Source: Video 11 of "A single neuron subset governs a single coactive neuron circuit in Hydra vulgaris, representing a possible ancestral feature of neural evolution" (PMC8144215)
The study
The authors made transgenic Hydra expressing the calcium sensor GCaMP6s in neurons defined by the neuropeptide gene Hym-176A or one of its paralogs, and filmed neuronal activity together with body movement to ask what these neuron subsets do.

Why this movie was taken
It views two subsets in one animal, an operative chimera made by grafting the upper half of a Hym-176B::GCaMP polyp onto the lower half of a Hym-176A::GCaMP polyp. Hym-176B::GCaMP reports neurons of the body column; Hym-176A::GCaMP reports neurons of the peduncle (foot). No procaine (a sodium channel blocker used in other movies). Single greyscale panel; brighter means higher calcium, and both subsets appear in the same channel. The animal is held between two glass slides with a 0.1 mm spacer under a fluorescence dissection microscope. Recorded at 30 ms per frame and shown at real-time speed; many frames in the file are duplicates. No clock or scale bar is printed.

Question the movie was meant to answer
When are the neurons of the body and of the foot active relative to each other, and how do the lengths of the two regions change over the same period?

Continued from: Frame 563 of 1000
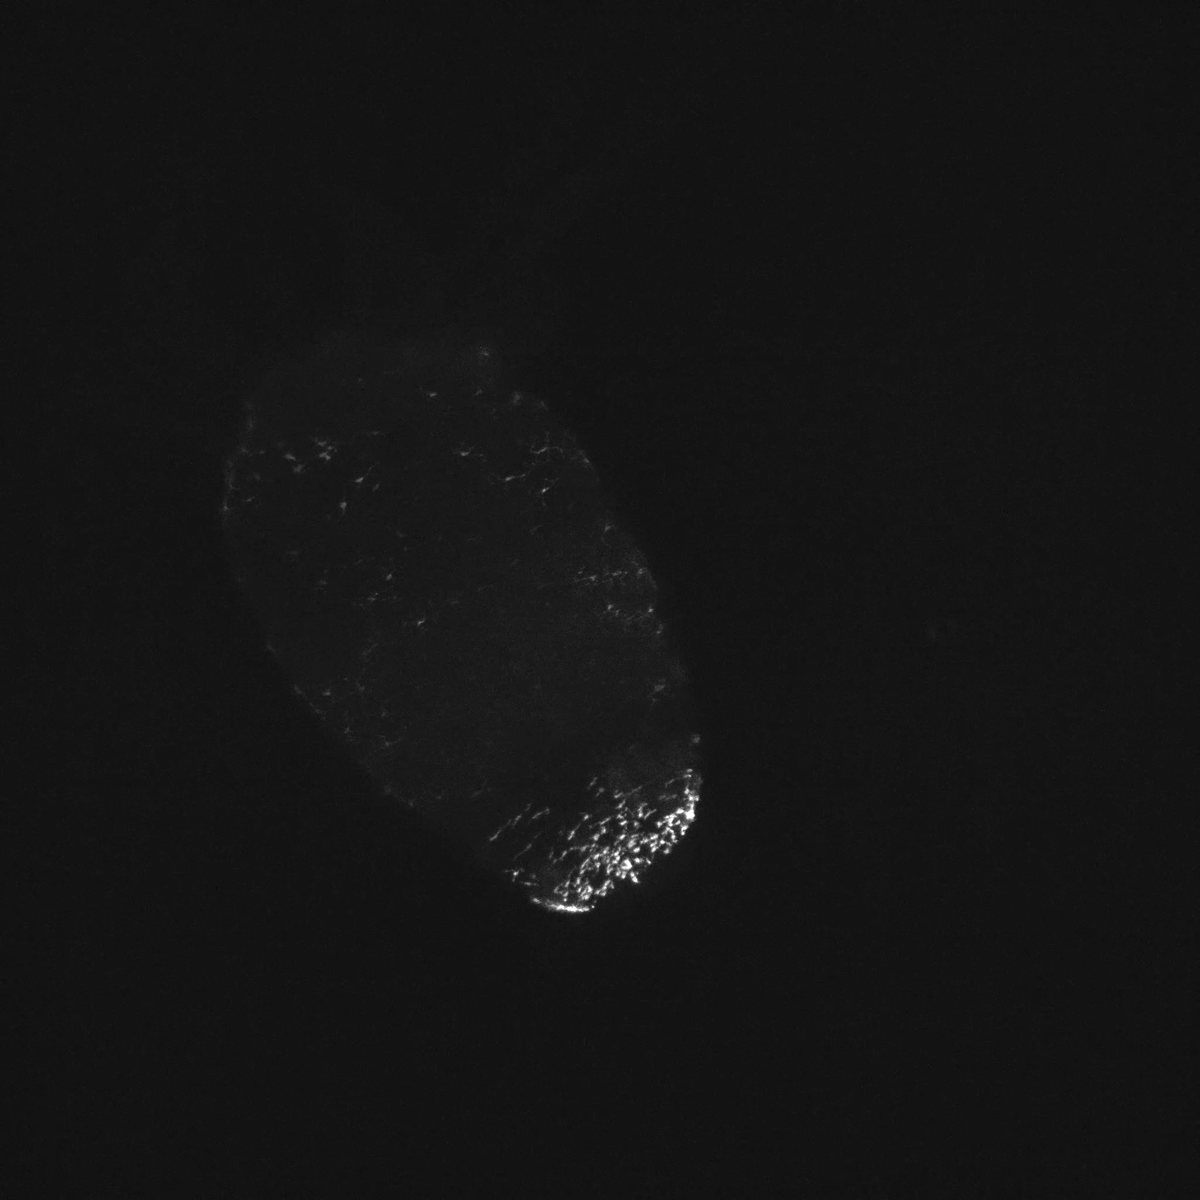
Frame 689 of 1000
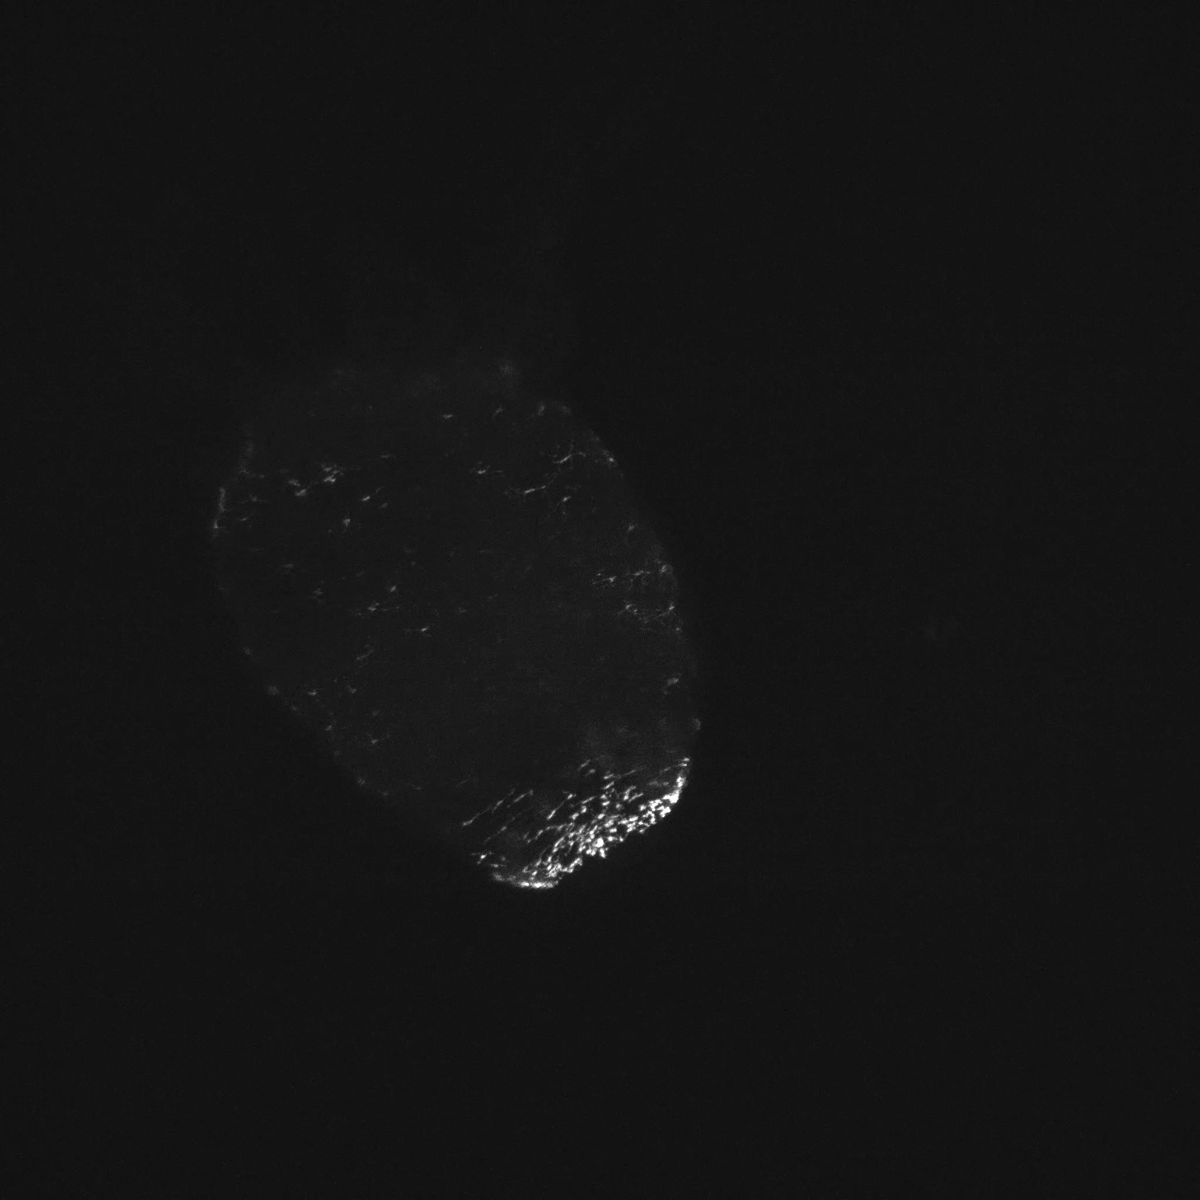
The polyp fires a fourth joint pulse, shortening from an already compact state. After the third pulse the foot is drawn headward quickly, then more slowly over about 2 s, while both subsets dim partially and the column does not re-extend. Hym-176B cells and neurites then brighten along the column, those nearest the head ahead of those nearest the foot, and about one frame step later the Hym-176A neurons brighten together.

The foot has barely moved by the time both subsets are bright, and only slight further shortening follows. This order favours neurons driving muscle over movement exciting the neurons, and the head-to-foot gradient favours a signal that travels down the column. Most of the shortening in this interval belongs to the third pulse; the fourth adds little, probably because the muscle is near its limit against trapped gut fluid. The Hym-176A cells and processes are stretched further around the circumference.

The pulses have so far come closer together: by file time the first three intervals are about 5.6, 4.3 and 2.8 s.

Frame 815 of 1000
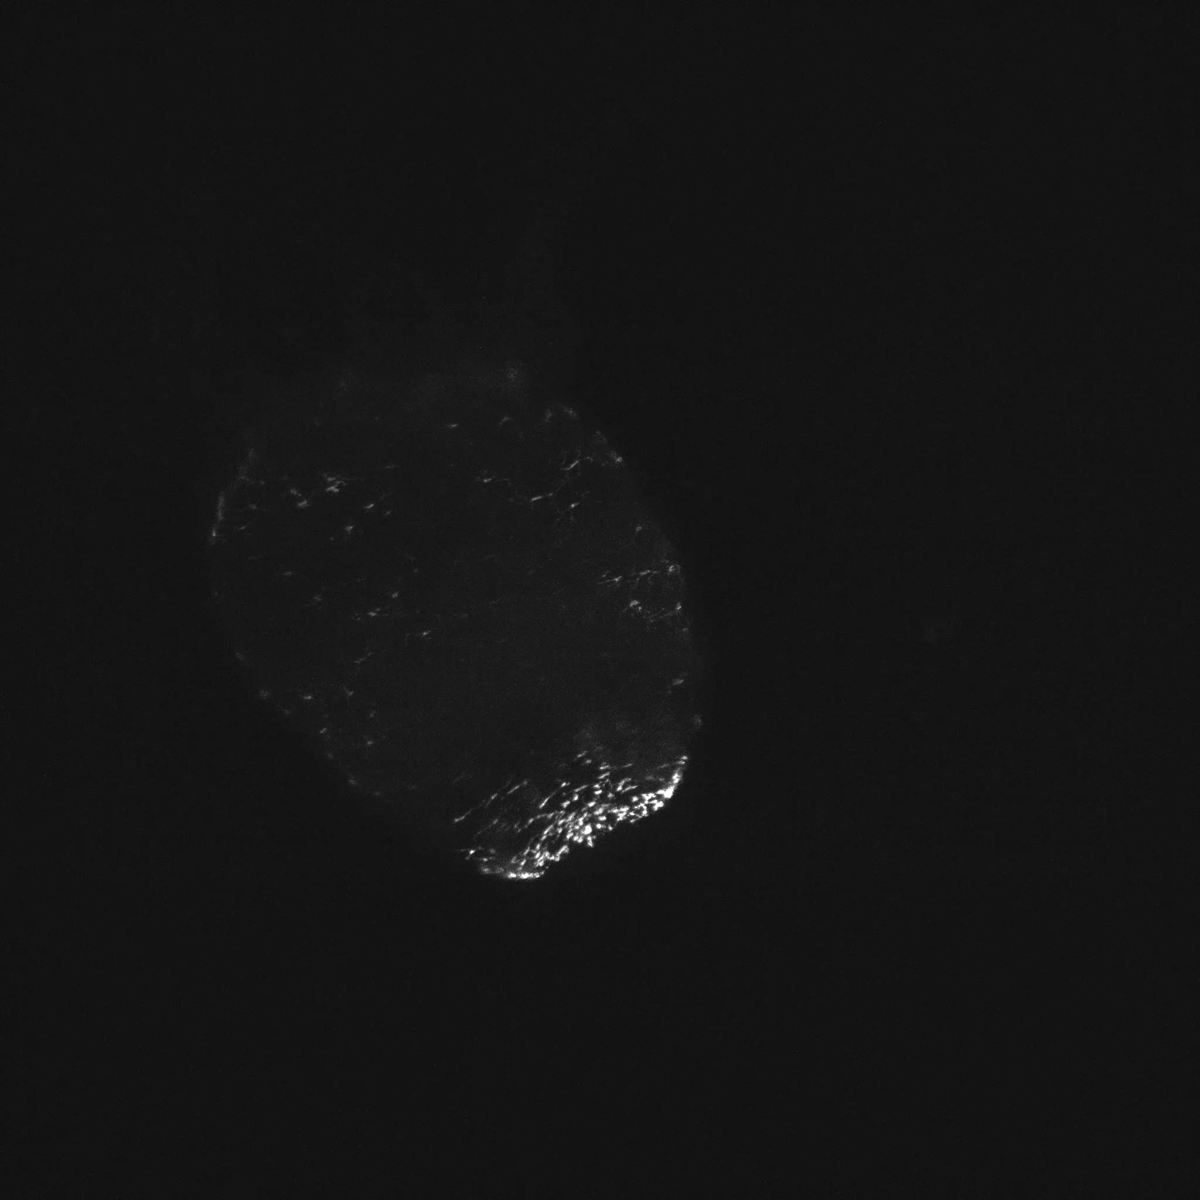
The polyp fires a fifth joint pulse of the same burst, which adds very little shortening. For up to about 1.7 s after the last frame, both subsets dim as calcium from the fourth pulse decays, and the column stays compact. Hym-176B cells and neurites then brighten along the column, and within about one frame step the Hym-176A neurons follow from the basal disc to the body boundary. The body lead is small here, but it has the same sign as before.

The foot is almost still when both subsets are already bright, then moves slightly headward while their signals fade again. This repeats the order seen in the fourth pulse and supports neurons driving muscle. The shrinking yield per pulse fits muscle near its limit, so late pulses probably mainly maintain tension and prevent re-extension.

The gap since the fourth pulse is about 3.2 s by file time, slightly longer than the one before it, so the early quickening of the burst has stopped.

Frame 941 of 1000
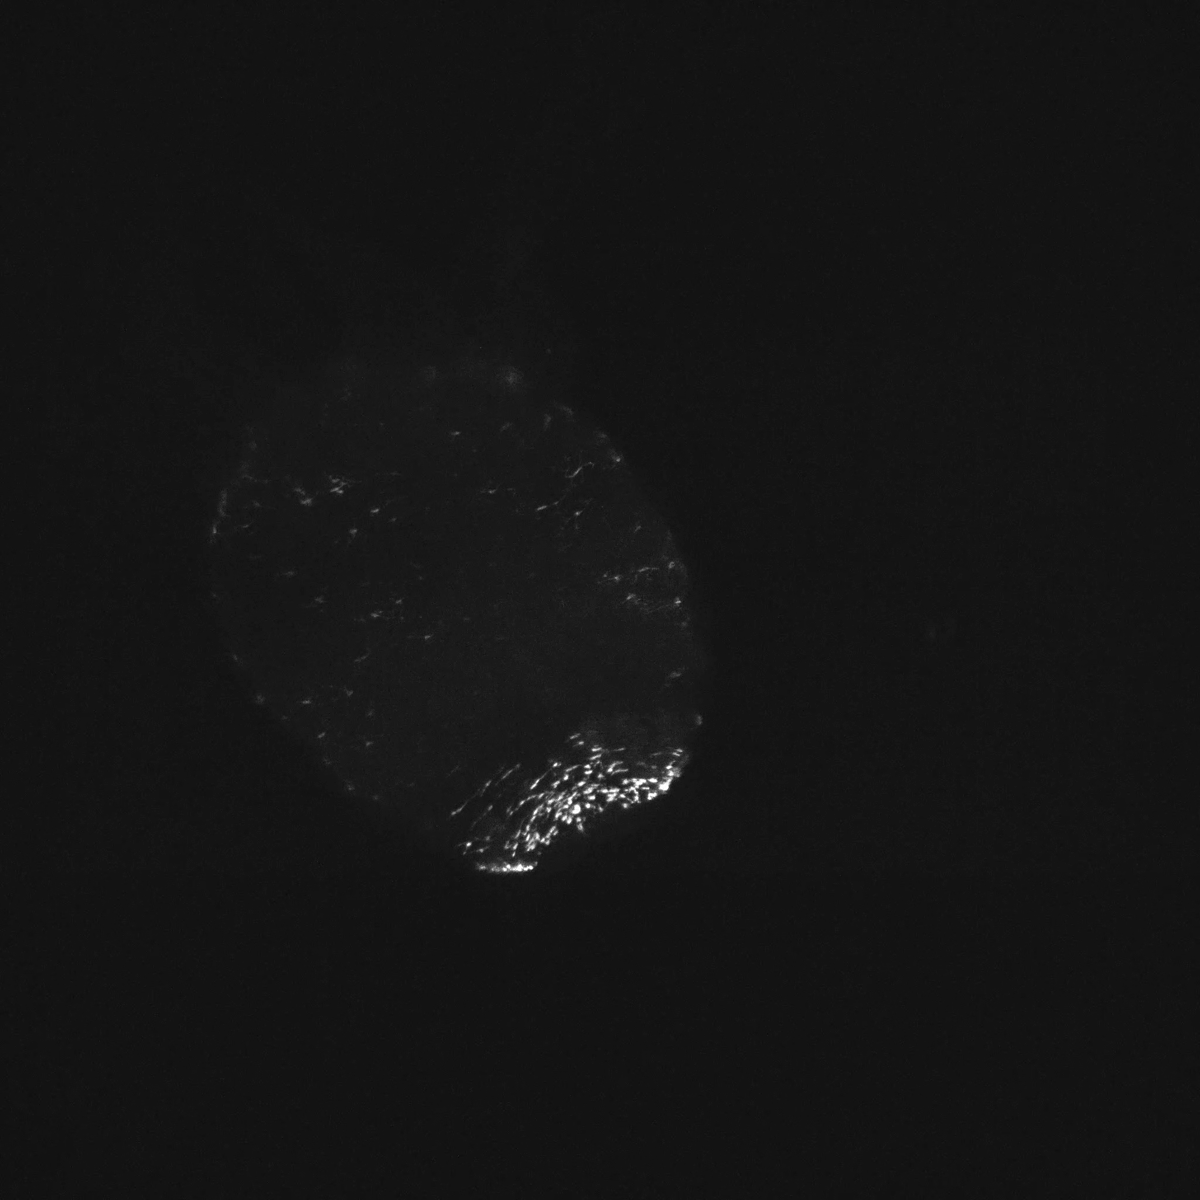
The polyp fires a sixth joint pulse, clear in the neurons but with little mechanical effect. For up to about 1.3 s after the last frame, both subsets dim while the column stays compact. Hym-176B cells and short neurites then brighten along the column, gaining nearly half as much again over their level just before, with those nearest the head slightly ahead. About one frame step later the Hym-176A neurons gain about a fifth. Both then ease, the body cells by the larger fraction, until the end of the interval.

The foot moves slightly headward, mostly from this rise onward, so neural activity again precedes shortening, which amounts to only a few per cent of the polyp's current length. The peduncle band hardly shortens further, so the added shortening is mainly in the body column. The aboral end looks more indented between its edges, possibly because the muscle pulls its centre inward.

The polyp still has not re-extended, which fits pulses recurring before tension is lost. The weak yield of a strong neural pulse again points to muscle near its limit, not to failing excitation.

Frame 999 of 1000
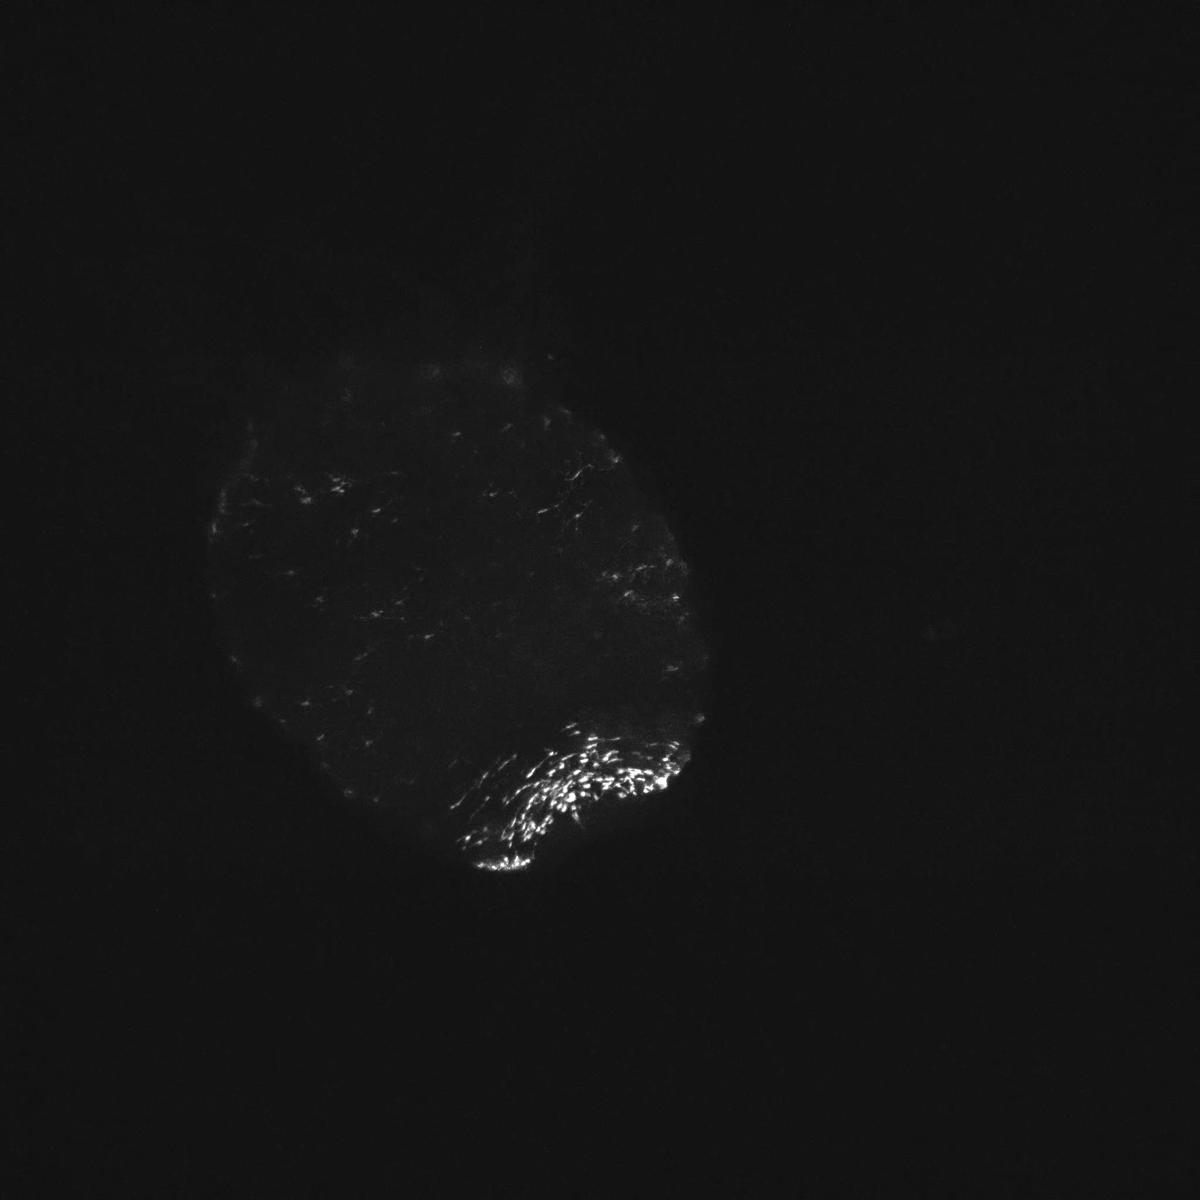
The polyp fires a seventh joint pulse, which again adds very little shortening. For about the first 0.7 s both subsets stay dim and the foot creeps only slightly. Hym-176B cells and short neurites along the column then brighten, and about one frame step later Hym-176A neurons brighten modestly. The foot continues to creep headward for the rest of the interval, while the signals stay up or ease only slightly.

The middle of the peduncle seems to move headward slightly more than the basal edges on either side, deepening the indentation. This fits muscle pulling the aboral centre inward, perhaps while the edges are held by trapped fluid or the glass.

From the third pulse on, pulses recur roughly every 3 s by file time, as if a shared rhythm drives both grafted halves. The movie thus supports joint quiet at full length and joint pulses during contraction in which the body neurons rise slightly before the foot neurons. It does not prove that the body neurons excite the foot neurons, or that either subset causes the shortening.

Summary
Hydra's nerve net drives sheets of epithelial muscle. In Hydra generally, longitudinal ectodermal fibres shorten the tube, which must then widen around trapped gut fluid. By file time (30 ms per frame; duplicates make it an upper limit), both labelled subsets stay quiet for about 6.5 s while the polyp lies long and slender, with only a steady resting signal in the peduncle neurons. A shift near 4 s moves the polyp without changing its length and is probably passive.

At about 6.5 s body neurons just below the head brighten, the peduncle neurons follow about 0.1 s later, and the column contracts. Six more joint pulses follow at about 12, 16.5, 19, 22.5, 25.5 and 29 s. Intervals shorten from about 5.6 to 2.8 s, then settle near 3.2 s. Calcium partly decays between pulses, yet the body does not re-extend, so successive pulses ratchet it shorter with diminishing effect. By the end the polyp is a compact barrel roughly a third of its starting length. In the first pulse calcium in body neurons precedes any visible movement, and in later pulses most movement follows calcium, which fits neurons driving muscle.

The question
This movie answers it for this one animal. Body and foot neurons are quiet together at full length (frames 1–185) and fire together in seven pulses during contraction, with the body rising first, by one to two sampled frame steps (about 60–120 ms by file time). The lead is clearest in the first pulse (body at 217, foot at 221) and small in the fifth. Within later pulses the body cells nearest the head also rise slightly before those nearest the foot. The lead is close to the sampling limit, but it has the same sign in every pulse, and in the procaine-treated chimera from the same study (Supplementary Video 13) foot activity follows body activity by a longer gap.

Both regions shorten over the same burst. The whole polyp falls to about two thirds of its length after the first pulse, under half after the second and about a third by the end. The peduncle falls to about half in the first pulse and to a little over a third by the second, then hardly changes, so late shortening is in the body. Lengths are projections. Causation is not shown.

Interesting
1. Body neurons lead the foot. Peduncle nerve cells joined by gap junctions have been proposed as the contraction pacemaker (PMC3882753), so a body-first order is notable. Excitation may start near the head and travel down, or an unlabelled common driver may reach the body first; a difference in indicator response between subsets could add to the lead. The order is well supported here, its meaning is a guess. Faster imaging with all neurons labelled, and cutting the column between the subsets, would test it.

2. Tension outlasts calcium. The body stays short, and even creeps shorter, while neuronal signals fade, so each pulse adds to the last. Slow muscle relaxation or sustained low-rate firing could explain this. The ratchet is clear, its cause is not. Imaging muscle and neuronal calcium together, then silencing neurons mid-burst, would separate them.

3. The aboral end indents late, its centre apparently moving headward more than its edges, while peduncle cells and processes become stretched around the circumference. Muscle may pull the basal centre inward, but glass compression could shape it. I am moderately sure of the indentation and unsure of its cause. Filming uncompressed polyps from the side, with muscle fibres labelled, would help.

